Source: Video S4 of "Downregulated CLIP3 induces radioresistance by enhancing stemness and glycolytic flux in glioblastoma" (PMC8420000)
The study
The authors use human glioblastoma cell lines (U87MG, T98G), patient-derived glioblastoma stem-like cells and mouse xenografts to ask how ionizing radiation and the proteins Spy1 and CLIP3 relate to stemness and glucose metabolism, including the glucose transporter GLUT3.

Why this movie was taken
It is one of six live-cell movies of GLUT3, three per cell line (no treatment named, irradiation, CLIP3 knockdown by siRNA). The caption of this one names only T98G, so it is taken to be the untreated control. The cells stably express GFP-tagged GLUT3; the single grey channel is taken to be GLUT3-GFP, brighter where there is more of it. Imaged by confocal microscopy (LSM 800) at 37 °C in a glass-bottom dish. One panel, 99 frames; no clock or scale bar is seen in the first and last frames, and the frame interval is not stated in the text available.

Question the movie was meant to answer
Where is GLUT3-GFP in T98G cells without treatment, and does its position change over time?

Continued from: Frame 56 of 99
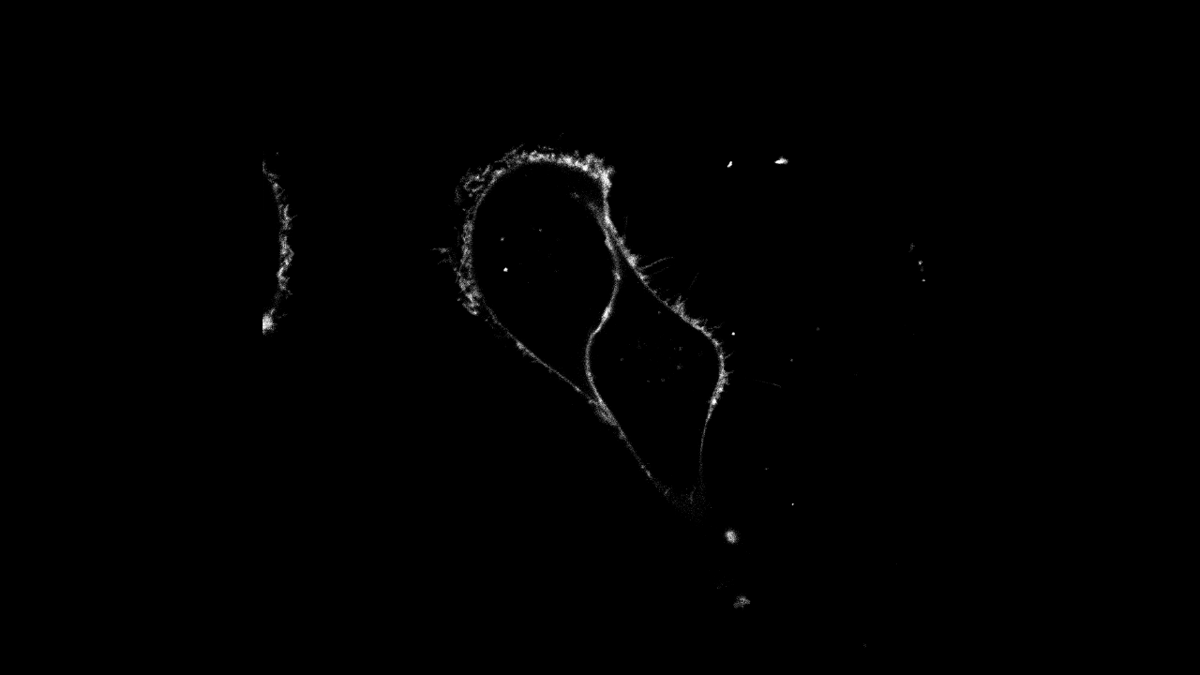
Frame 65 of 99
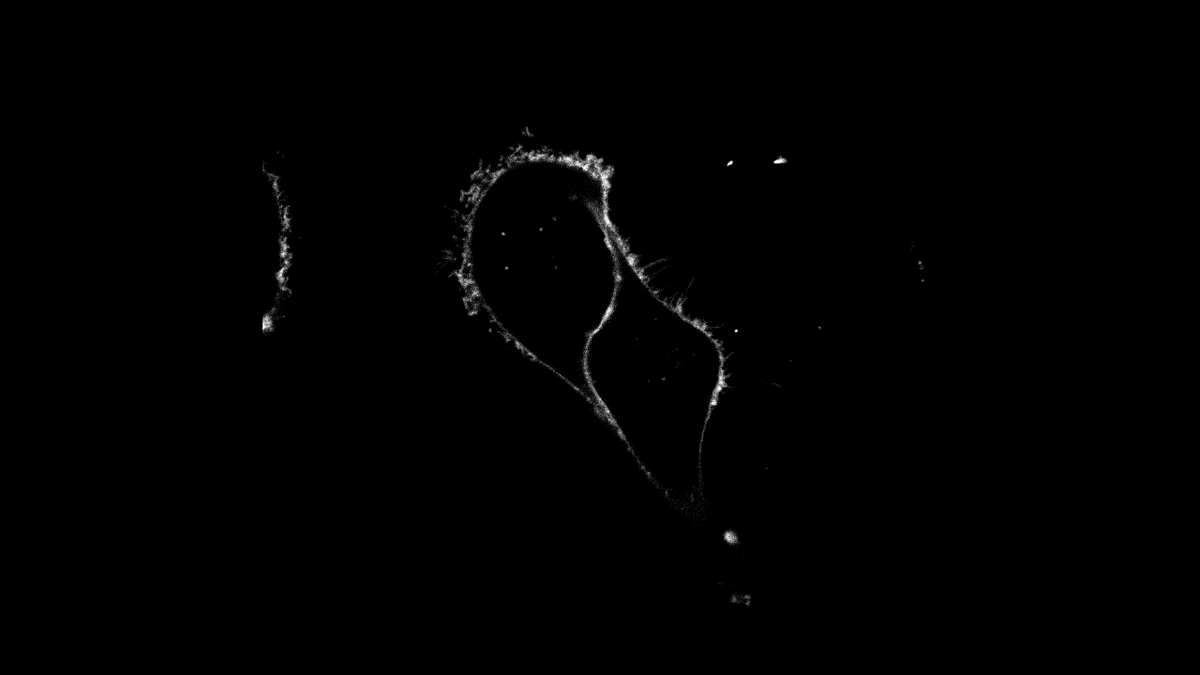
GLUT3 remains at the plasma membrane, though the first cell briefly shows more of its sparse internal pool. One faint punctum becomes clear deeper in the cell, level with the bright one, and persists, while another emerges late on the side toward the shared contact. The established bright punctum holds its place but fades over several frames to less than half its brightness, while its upper neighbour brightens with only a small shift. Carriers at different depths moving through the thin section would explain these opposite changes better than a wave of endocytosis. This fading is slower than the abrupt flickers seen before, as a slow change in the carrier's depth would give; it does not look like sudden fusion.

On the first cell's outer flank, the spread loops near the rounded end gather into a more compact fringe, while short tufts stand out along the lower flank. A branched fragment comes into view beyond the rounded end, perhaps the tip of a protrusion whose base lies out of focus. Membrane bending and actin turnover probably continue without withdrawing GLUT3 from the surface.

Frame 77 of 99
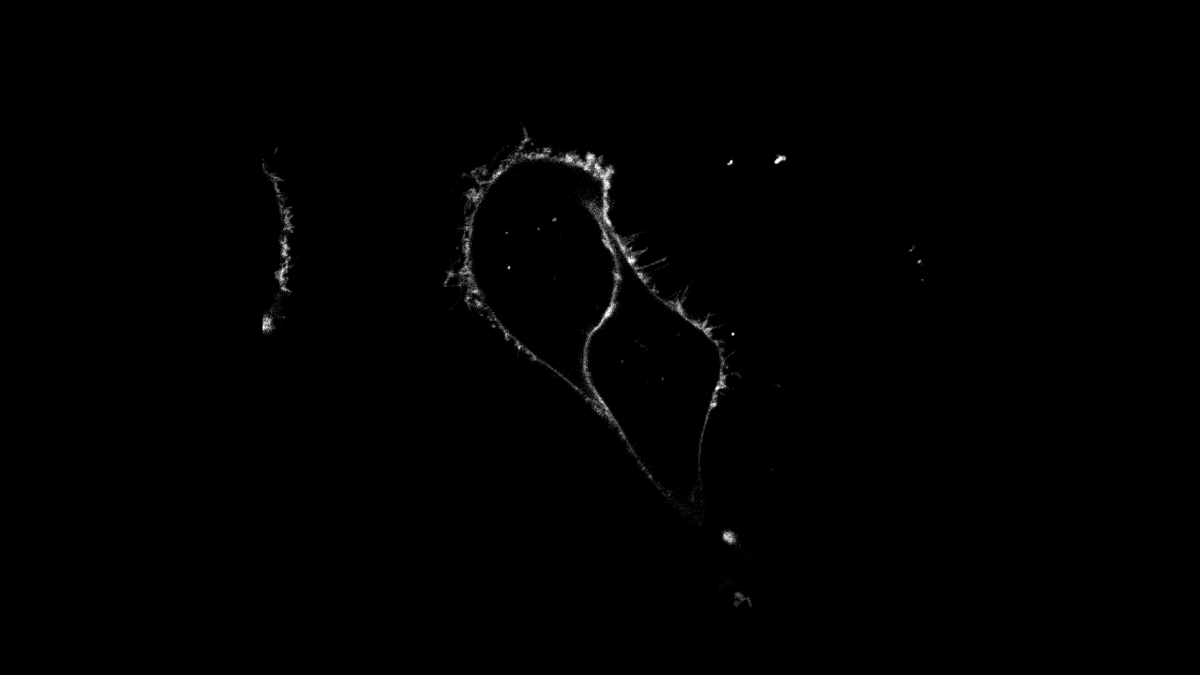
GLUT3 remains a surface pool, and the recovery of the first cell's bright punctum strengthens the focal-plane explanation for its latest loss. It flickers, then regains much of its brightness almost in place. The punctum that emerged late on the side toward the shared contact also strengthens and persists, while the bright one's upper neighbour dims. Such unsynchronized changes suit endosomes or lysosomes at different depths better than a pulse of uptake. Not every carrier is confined: the faint deeper punctum drifts steadily in one direction for about ten frames, then is lost, as slow transport along the cytoskeleton or drift with the surrounding cytoplasm might produce. In the second cell, one of the lower pair fades, while a dim punctum returns nearer the shared contact, where one had flashed before.

The fragment beyond the first cell's rounded end becomes a spike continuous with the margin, supporting the earlier guess that it was a protrusion tip with its base out of focus. Below, the flank's dense folds thin out and a small open loop stands off the surface, while finer protrusions fan out on the second cell near the junction. Bending and probably actin turnover keep reshaping GLUT3-bearing membrane, without visible net internalization.

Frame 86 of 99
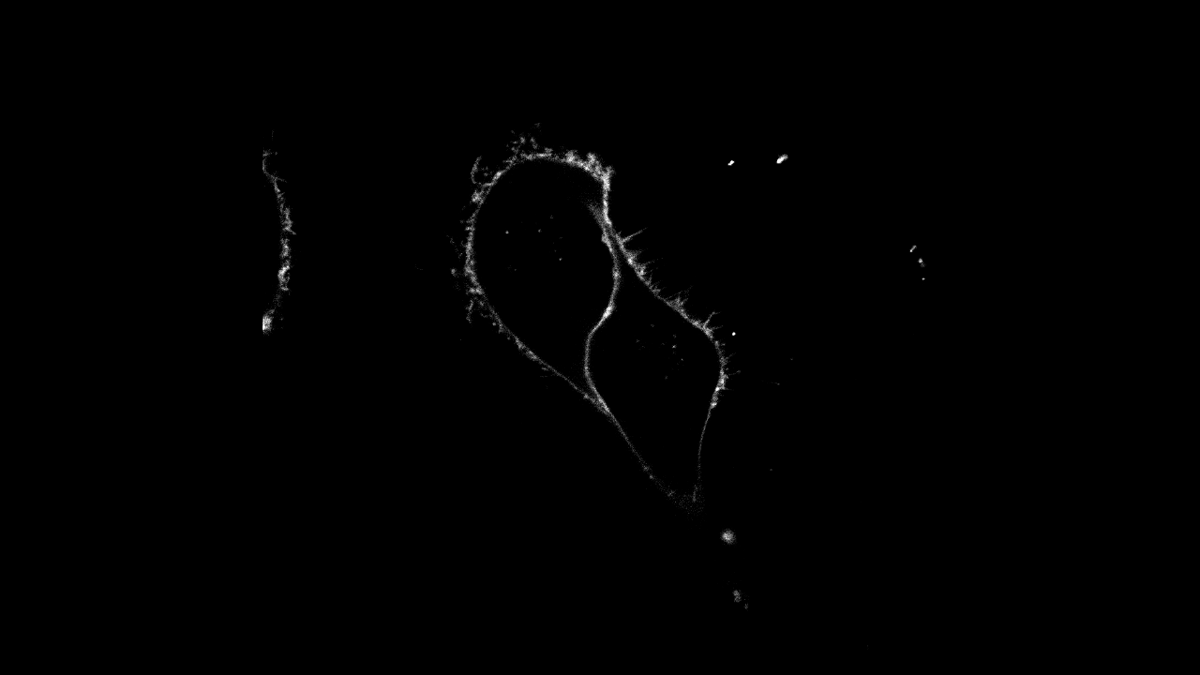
GLUT3 stays at the plasma membrane, while carrier movement and a probable small focus shift together change what is in view. In the first cell the two brightest puncta switch out of step: the one toward the shared contact peaks while the established bright one dims, the bright one recovers as the other fades, and then it vanishes within one frame. Neighbouring carriers doing opposite things in successive frames must be moving at least partly on their own, not only with the focus. A dim punctum also becomes clear deeper in the cell. In the second cell, the punctum near the shared contact is lost as several others emerge around the centre.

Over the last few frames the cells as a whole dim by roughly a tenth, membrane fragments beyond the second cell's tapered end weaken, and some spots outside the cells brighten. A change in focal depth explains this mixture better than synchronized fusion or a burst of endocytosis.

The first cell's spike gives way to scattered tufts over the rounded end. A curled strand lifts off its upper flank, while the open loop lower down breaks up into short pieces, perhaps as parts leave the section. Bending and probably actin turnover keep rearranging surface GLUT3, without visible net internalization.

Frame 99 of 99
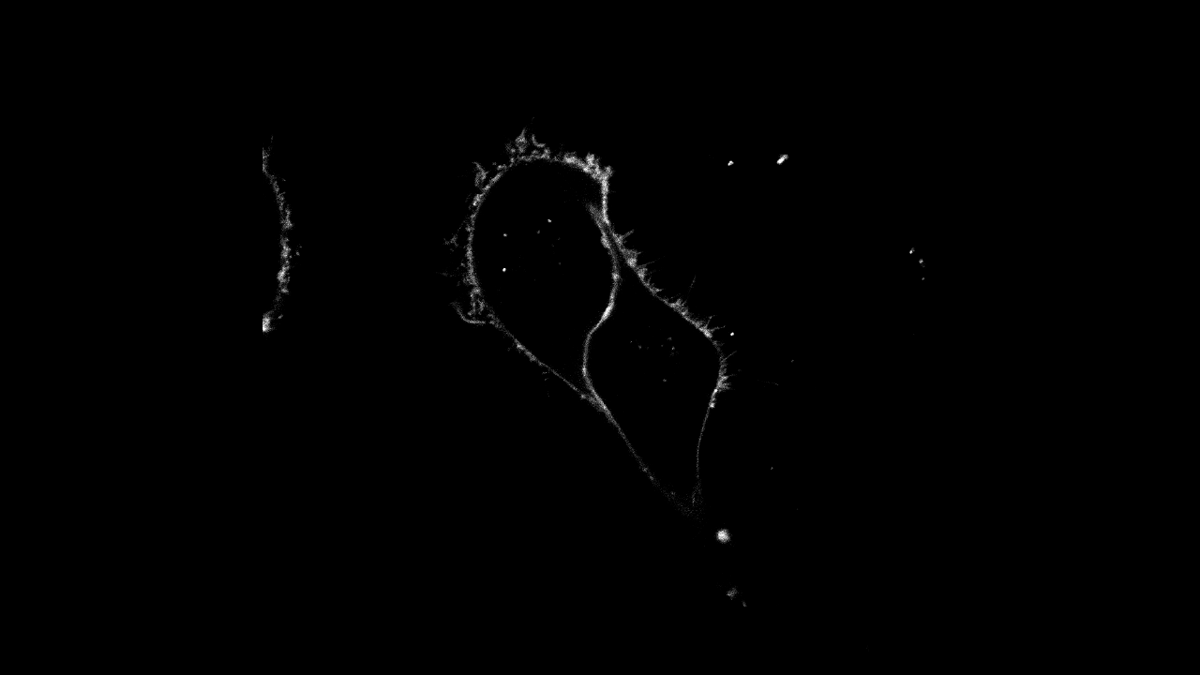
GLUT3 ends the movie where it began, mainly at the plasma membrane, with the shared contact preserved. The surface is dimmer than at the start, by about a quarter to a third in all three cells and along the contact alike. The puncta seen inside the two full cells gain less than one percent of what the surface loses, so visible internalization cannot account for it; photobleaching, with some focus drift, probably does. The cycling rate remains unknown, because no bleaching-recovery or surface-labelling data are available.

Inside the first cell, the bright punctum toward the contact returns abruptly near where it had faded, drifts only slightly and then dims. Nearer the outer flank, a faint spot comes and goes before brightening sharply in the last frame, probably the carrier lost earlier. Both returns favour endosomes or lysosomes moving through the focal plane over fusion. The second cell keeps its scattered puncta, one of them flaring for a single frame.

On the first cell's lower flank, a curled strand emerges from the fringe and opens outward into a long hook, while tufts over the rounded end gather into a peaked, looped cluster. Bending, perhaps with actin-driven growth, thus keeps rearranging GLUT3-bearing membrane even while overall surface localization holds.

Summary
GLUT3 lets glucose enter a cell only while it sits in the plasma membrane, so uptake depends on the balance between delivery, endocytosis and recycling. In these T98G cells GLUT3-GFP stays mainly at the surface from frame 1 to frame 99 (real time unknown). It outlines both cells and their shared contact, and only sparse puncta, probably endosomes or lysosomes, lie inside.

The free membrane that carries GLUT3 keeps remodelling. On the first cell's outer flank, protrusions branch by frame 12, loop and fold by frames 28–40, gather into a compact fringe by frames 56–65, and leave a long hook by frame 99. Bending certainly contributes; actin turnover probably does too. Most internal puncta jitter in place, though two fainter ones creep in one direction before being lost (frames 32–35 and 67–76). The first cell's brightest one flickers between frames 24 and 36, is steady by frame 40, is lost at frame 86 and probably returns at frame 99, which suits movement through the optical section better than fusion. No arrival from, or fusion with, the surface was seen.

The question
The movie answers this partly. It clearly shows where GLUT3-GFP is: mainly at the plasma membrane, including protrusions and the cell contact, with a small visible internal pool (frames 1, 40 and 99). Its overall distribution does not visibly change, although the surface dims by about a quarter to a third, the GLUT3-bearing protrusions rearrange (frames 12, 40, 65 and 99) and individual puncta come and go. Visible puncta gain less than one percent of the signal the surface loses, so the dimming is not visible internalization; bleaching and focus drift are likelier.

It does not show how fast GLUT3 cycles, because balanced exchange would look the same. Dim vesicles may fall below the display threshold, and one optical section misses most of the cell. Overexpression may matter: neurons keep much of their own GLUT3 inside, partly in rab11 recycling endosomes, whereas overexpressed GLUT3 can sit mainly at the surface (PMC4297405). The companion movie of irradiated T98G shows many more internal puncta from its first frame, so it compares different cells, perhaps at a different depth, rather than before and after. Two cells and part of a third, without a stated frame interval, make a limited reference for irradiation or CLIP3 knockdown.

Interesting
First, free margins carry dense GLUT3-bearing protrusions while the shared contact stays free of long ones. The folds may enlarge the transport area facing the medium. The difference is clear, but its function is a guess. A general membrane dye would separate GLUT3 enrichment from extra membrane, and a glucose sensor with actin inhibition could test uptake.

Second, GLUT3 becomes less even along the shared contact. A stretch near its bend, little brighter than its neighbours at frame 1, carries about twice their signal from frame 40 on, even while the rest of the contact dims. Folding or interdigitation of the two membranes, a tilt of the contact, or local GLUT3 clustering could do this; z-stacks with a membrane dye would distinguish them.

Third, GLUT3-positive fragments lie beyond the second cell's tapered end. One is compact from the start, sometimes trails a faint strand away from the cell (frames 16, 28 and 40), becomes rounder by about frame 50, and moves by about its own width toward the cell by frame 99. It could be a retraction-fibre remnant, a migrasome-like body, a shed vesicle, or an out-of-plane extension still attached to the cell. Its movement toward the cell would suit a tether, but free drift is not excluded; z-stacks, tetraspanin labelling and longer tracking could resolve it.

